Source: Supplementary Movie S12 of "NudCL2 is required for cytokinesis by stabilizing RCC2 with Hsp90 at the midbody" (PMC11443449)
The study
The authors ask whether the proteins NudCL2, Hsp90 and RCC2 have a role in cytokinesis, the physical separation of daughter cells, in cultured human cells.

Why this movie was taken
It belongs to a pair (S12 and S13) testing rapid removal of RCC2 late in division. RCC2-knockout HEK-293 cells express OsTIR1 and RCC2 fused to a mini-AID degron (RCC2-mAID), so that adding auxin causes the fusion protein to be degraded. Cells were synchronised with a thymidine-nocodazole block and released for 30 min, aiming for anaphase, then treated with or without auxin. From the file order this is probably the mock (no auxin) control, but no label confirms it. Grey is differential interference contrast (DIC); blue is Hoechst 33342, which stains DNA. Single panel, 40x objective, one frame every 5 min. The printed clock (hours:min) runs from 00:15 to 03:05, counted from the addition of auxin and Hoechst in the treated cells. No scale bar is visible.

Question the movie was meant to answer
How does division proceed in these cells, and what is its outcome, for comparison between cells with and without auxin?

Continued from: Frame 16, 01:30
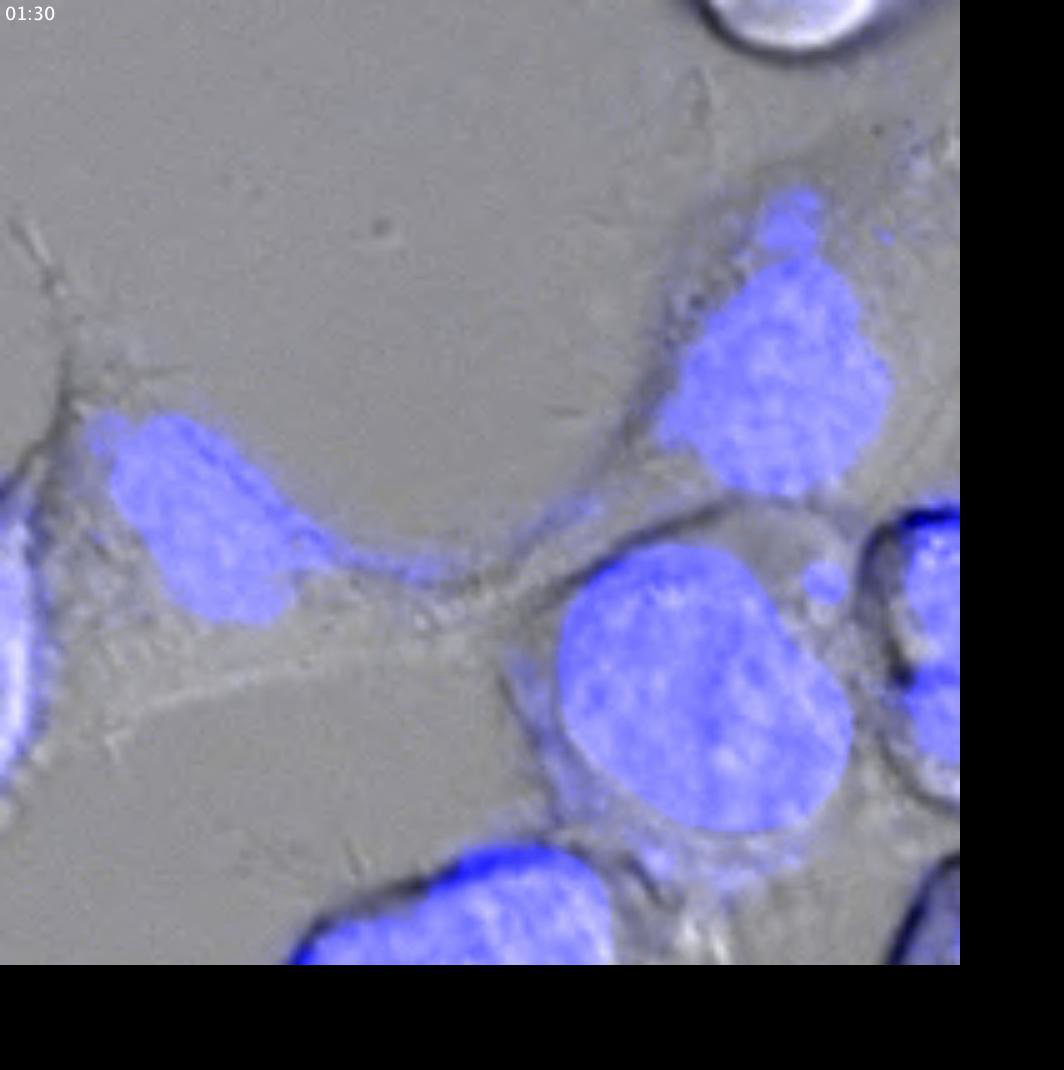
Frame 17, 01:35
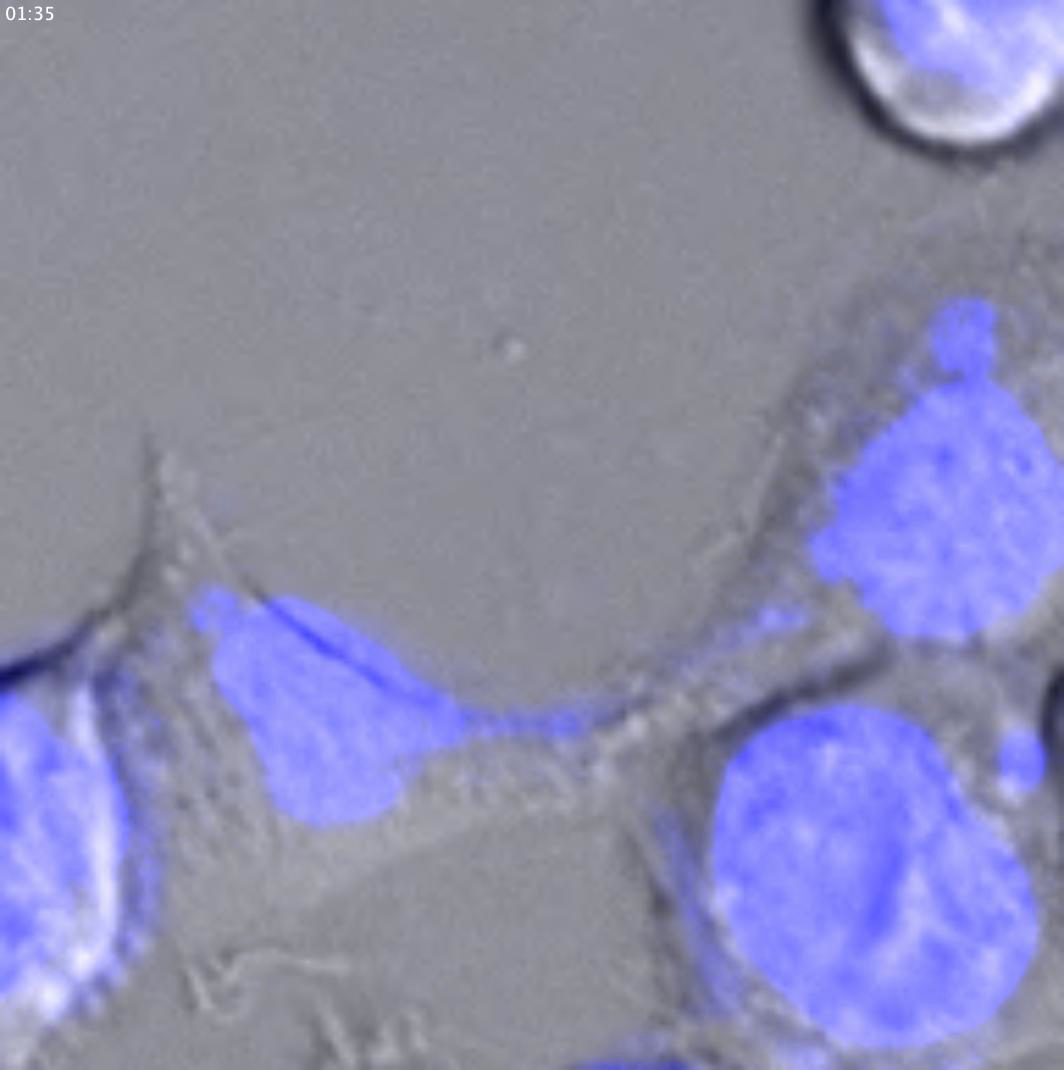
The outward pull has paused, and the daughters remain joined across the division site. Allowing for the frame's larger magnification, the distance between their nuclei is essentially unchanged. The left nucleus keeps its teardrop shape, and its Hoechst-positive tail is no longer lengthening. One explanation is that cell traction and resistance from the tether are roughly balanced; another is a lull in migration. The left daughter's long, thin outer process is much shorter, so it has probably retracted, reducing the pull on that side.

On the upper daughter's side, the brightest part of the DNA segment now lies closer to that nucleus, with a faint trail leading back to the neck. This could be trapped chromatin recoiling or a different stretch coming into focus. A gap toward the left tail remains, so a continuous chromatin bridge is still not shown. The neck persists, with no abscission after more than an hour of furrowed contact. The neighbour's nucleus shows a crease, and its probable micronucleus persists.

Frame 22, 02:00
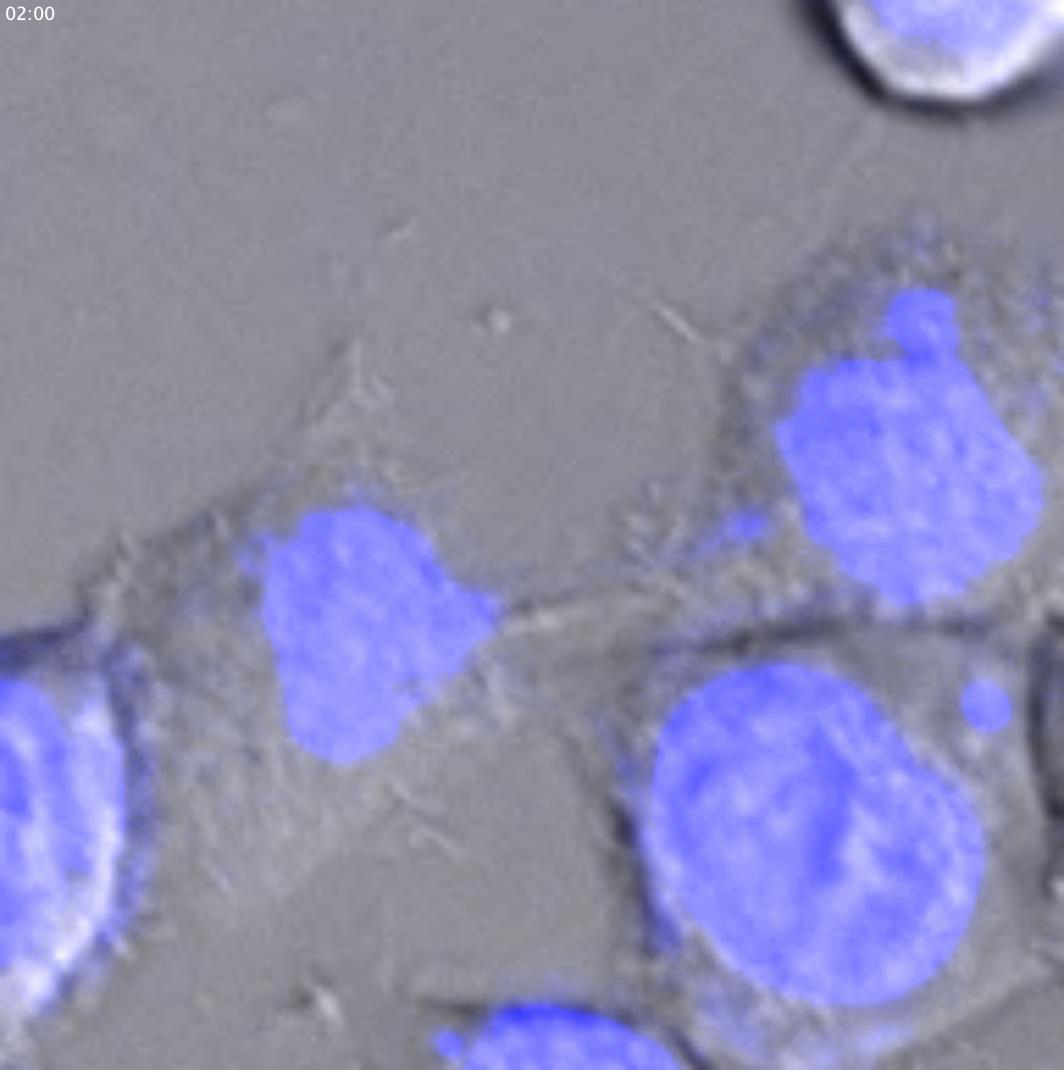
The tension on the left nucleus has eased, and it has drawn its chromatin tail back in. The Hoechst-positive tail shortens steadily, leaving only a small beak by 02:00 on a rounder nucleus. Meanwhile the two nuclei come roughly 13% closer. Both weaker outward traction and failure of the DNA tether could let the tail recoil, but the approach of the nuclei favours weaker traction as at least part of the cause. The withdrawal takes some 20 min, which suggests slow relaxation rather than a snap.

The left daughter now spreads broadly and extends a new process along its free side, so its pull is less directed along the division axis. The upper daughter's DNA segment stays near its nucleus without rejoining it, and the gap to the left beak has widened; it may become a micronucleus.

The thick neck has given way to a fine, straight strand beside ruffled membrane. This could be an intercellular bridge or a retraction fibre, so abscission remains unresolved.

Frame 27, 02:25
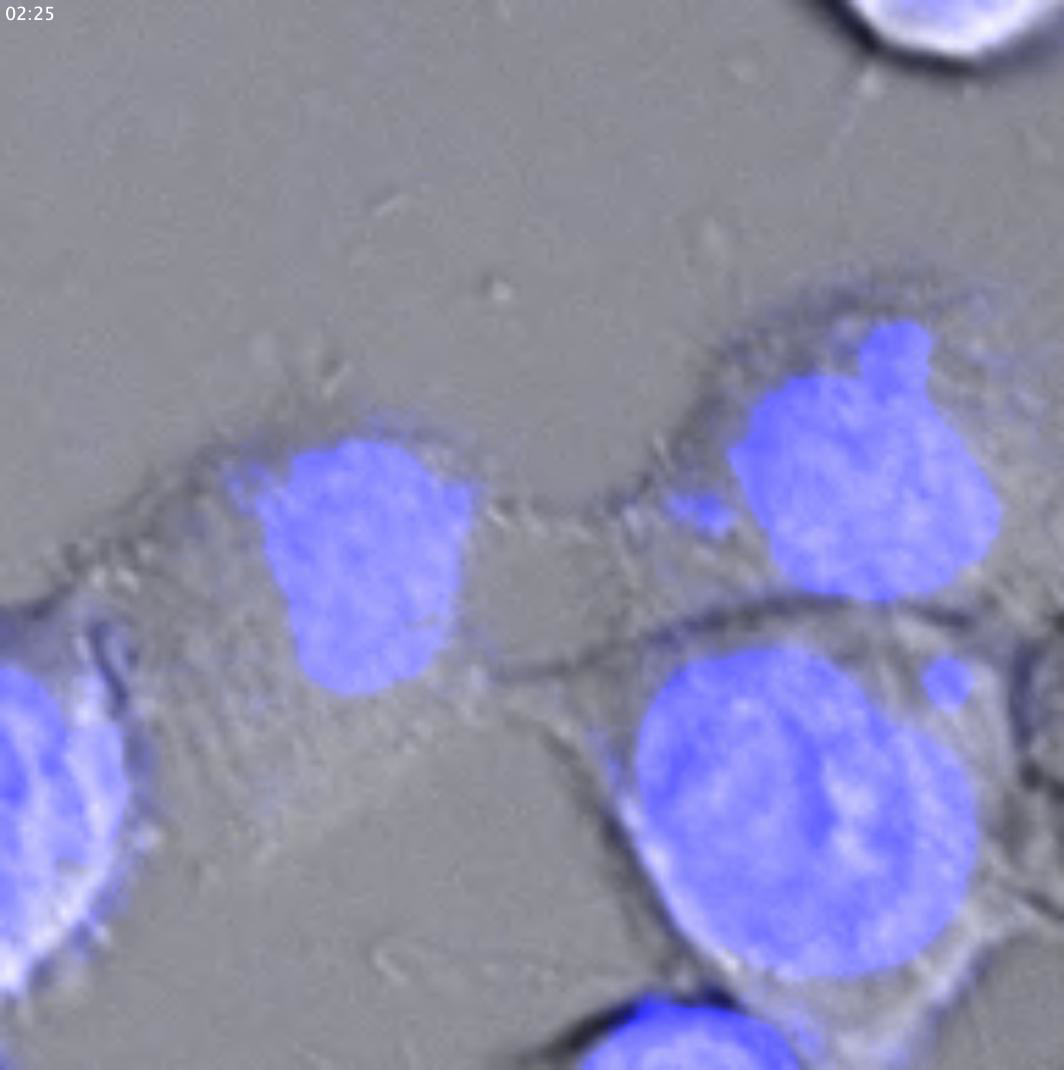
The daughters have stopped pulling apart and are still drifting together, yet a fine strand continues to link them about two hours after furrowing. Their nuclei come roughly 11% closer. The left daughter withdraws its free-side process between 02:05 and 02:15, consistent with its outward traction continuing to weaken.

The left nucleus loses its beak by about 02:10, then shows a small corner exactly where the strand meets it. The corner and strand have shifted together toward the cells' free edge. They may therefore still be mechanically coupled, but no Hoechst signal fills the strand, so a DNA connection is not shown. An intercellular bridge or a membrane tether fits equally well, and abscission is still undecided.

The stranded DNA segment steadily closes on the upper nucleus, and by 02:25 only a sliver of the earlier gap remains. It has also compacted from a streak with a trailing tail into a short body. This is what a piece no longer held at the division site would do as that daughter draws in its cytoplasm, whether it is a micronucleus or an extension still joined to the nucleus by DNA too thin to see. The upper nucleus keeps its lobe. The interphase neighbour extends a pointed process that reaches the left daughter by 02:25.

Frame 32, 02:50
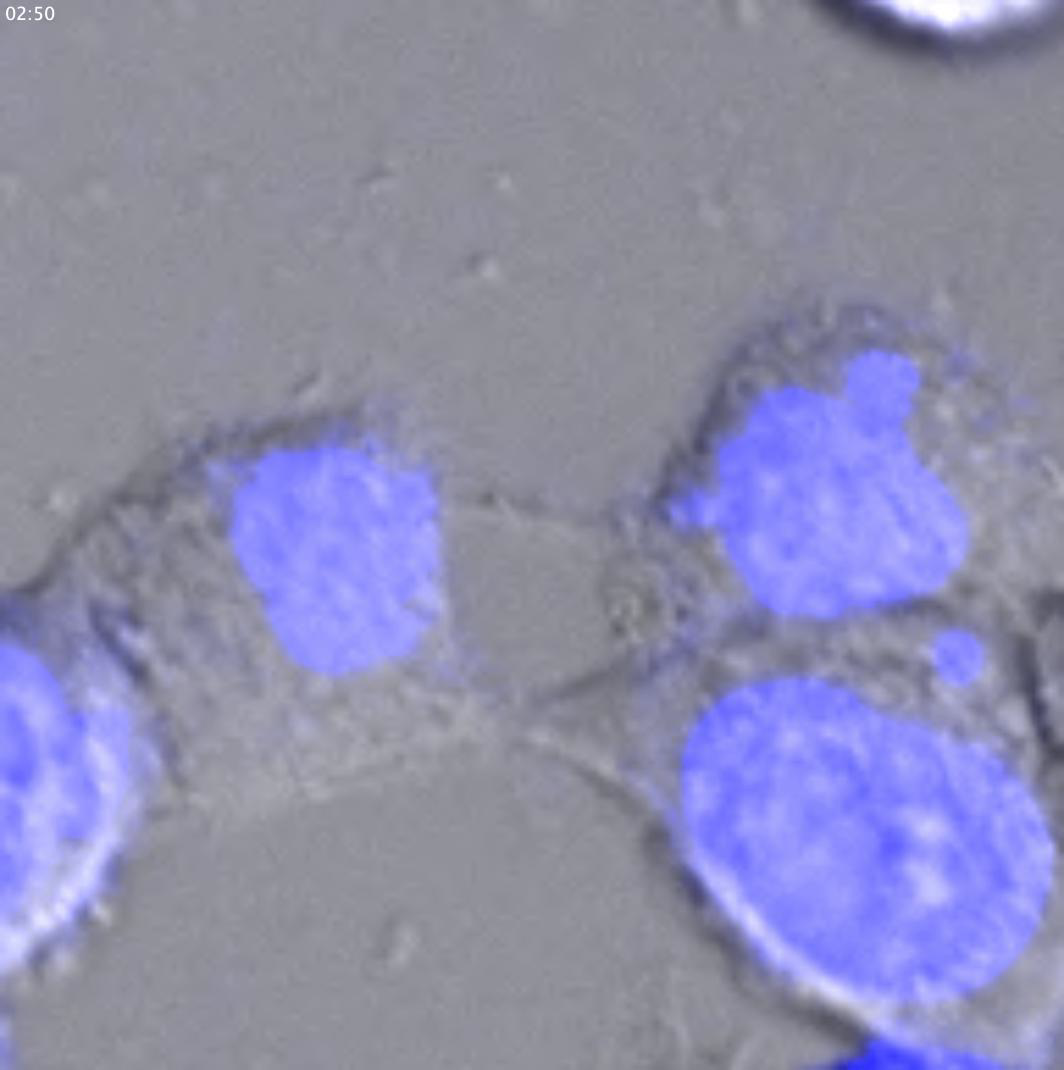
The daughters have settled into a standoff, still joined by one fine strand nearly two and a half hours after furrowing. Their nuclei no longer drift together; the distance between them is essentially unchanged. Both cell bodies have instead drawn back from the division site, so the strand now spans more bare substrate and stands out as a thin, nearly straight line. A small refractile bead sits on it nearer the left daughter and stays there in successive frames since about 02:40. A midbody would look like this and would make the strand an intercellular bridge, although a bead on a retraction fibre cannot be excluded without a marker. The left nucleus loses the corner that faced the strand, rounding off by about 02:45, which weakens the idea that the strand still pulls on that nucleus. No Hoechst signal runs along it. Abscission is not shown.

The stranded DNA segment touches the upper nucleus by about 02:30 and remains attached as a knob. It may be rejoining the nucleus, or a micronucleus may merely lie against it. The upper nucleus keeps its lobe.

The interphase neighbour's nuclear crease smooths out, probably through relaxation or rotation, and its probable micronucleus persists.

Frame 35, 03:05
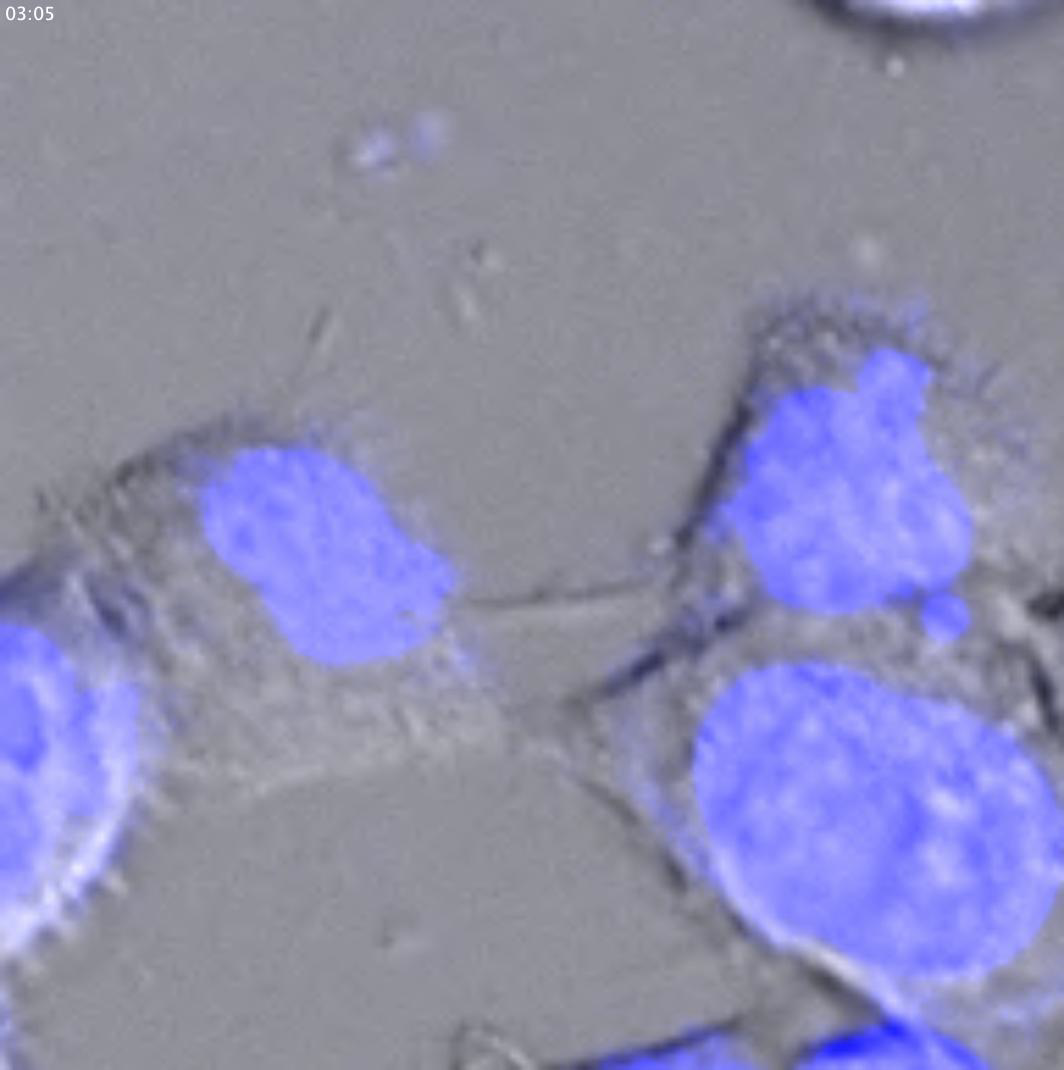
The division ends with two separate cell bodies, one nucleus in each, and no return to a binucleate cell, but a fine strand still joins the daughters about two hours and forty minutes after furrowing. Over the last 15 min the strand slides sideways toward the interphase neighbour while staying nearly straight, and its small bead moves with it. That suggests a tether suspended between the cells rather than a retraction fibre stuck to the substrate, and together with the bead it favours an intercellular bridge. The nuclei separate again by about 5%. The left nucleus elongates, and a blunt corner again faces the strand's end, so mechanical coupling remains possible, but no DNA is seen in it. Abscission is not shown.

The upper nucleus gradually takes in the stranded DNA segment, which shrinks from a knob to a slight bump. This favours rejoining over a persistent micronucleus, though overlap could hide it. The nuclear lobe remains, and the upper nucleus still covers about a quarter more area than its sister, which could reflect unequal segregation or different flattening.

The neighbour's probable micronucleus now appears to touch the upper nucleus, probably by overlap at the cell border. If this is the control, furrowing succeeded with RCC2 present, despite imperfect segregation.

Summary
An anaphase cell must separate its chromatids, constrict an actomyosin furrow, rebuild interphase shape and finally cut the intercellular bridge. At 00:15 the central HEK-293 cell was mitotic, with one condensed chromatin mass and blebbing ends. By 00:20 it held two DNA masses in two lobes, and by 00:25 furrowing was nearly complete. The left daughter re-spread from about 00:30 and its sister by 00:45–00:50, while their chromatin decondensed into nuclei.

The daughters then pulled apart until about 01:30, with Hoechst-positive pieces aligned between them. The left nucleus stretched into a teardrop as if chromatin at the neck resisted traction, but the gap between the pieces widened about fourfold from 01:20 to 01:30, so any bridge was yielding or already broken. From 01:35 to 02:00 the pull eased and the tail withdrew slowly. A fine strand replaced the thick neck by 02:00 and persisted to 03:05, later carrying a small bead and no Hoechst signal. The stranded DNA segment closed on the upper nucleus from 02:00, touched it by 02:30 and appeared to rejoin it. Neither ring, spindle nor RCC2 was imaged, so the molecular steps are inferred.

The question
Partly. Division proceeds quickly through chromosome separation and furrowing (00:15–00:25). The furrow never regresses: two cell bodies with one nucleus each remain at 03:05, so this cell did not become binucleate. Completion is less clear, because a beaded strand, probably an intercellular bridge, still joins the daughters (02:00–03:05) and abscission is not shown. Segregation also looked imperfect (00:55–01:30).

The paired movie, S13, supports reading this one as the control. There a cell also furrows early, but from about an hour on the clock its daughters merge, and two nuclei share one cell by about 02:25. The contrast lies in keeping the furrow, not in making it, as expected if RCC2 is needed after ingression or if depletion takes time. One cell in each movie cannot establish this; it needs more cells and measured RCC2 levels.

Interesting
1. Aligned DNA pieces and a teardrop nucleus (00:55–01:30) suggest a chromatin bridge, perhaps from merotelic attachments after nocodazole. I am moderately sure DNA was trapped, but not that it was continuous, and the widening gap suggests that it parted or thinned. The upper nucleus also stays about a quarter to a third larger in area, which unequal segregation or flattening could explain. Z-stacks of H2B with LAP2β or BAF, in cells with and without nocodazole, would test this.

2. The late strand carries a persistent bead (about 02:40–03:05) and shifts sideways while staying straight, which favours a suspended bridge with a midbody over a retraction fibre. A beaded strand also lasts about two hours after furrowing in S1, another movie from this study, so its persistence need not mean a checkpoint or light damage. In HeLa cells, pulling by the daughters delays abscission and its release permits it (PMC9730121), so the long pull before 01:35 may have contributed here. Tubulin, CEP55 and CHMP4B imaging, with a test of cytoplasmic exchange and Hoechst-free controls, would distinguish these.

3. The stranded DNA segment seems to merge with the upper nucleus (02:30–03:05), which could mean that it stayed connected or rejoined instead of forming a stable micronucleus. My confidence is low to moderate, because overlap could hide it. Three-dimensional imaging of H2B, lamin B1 and an NLS reporter would show whether they share one envelope.

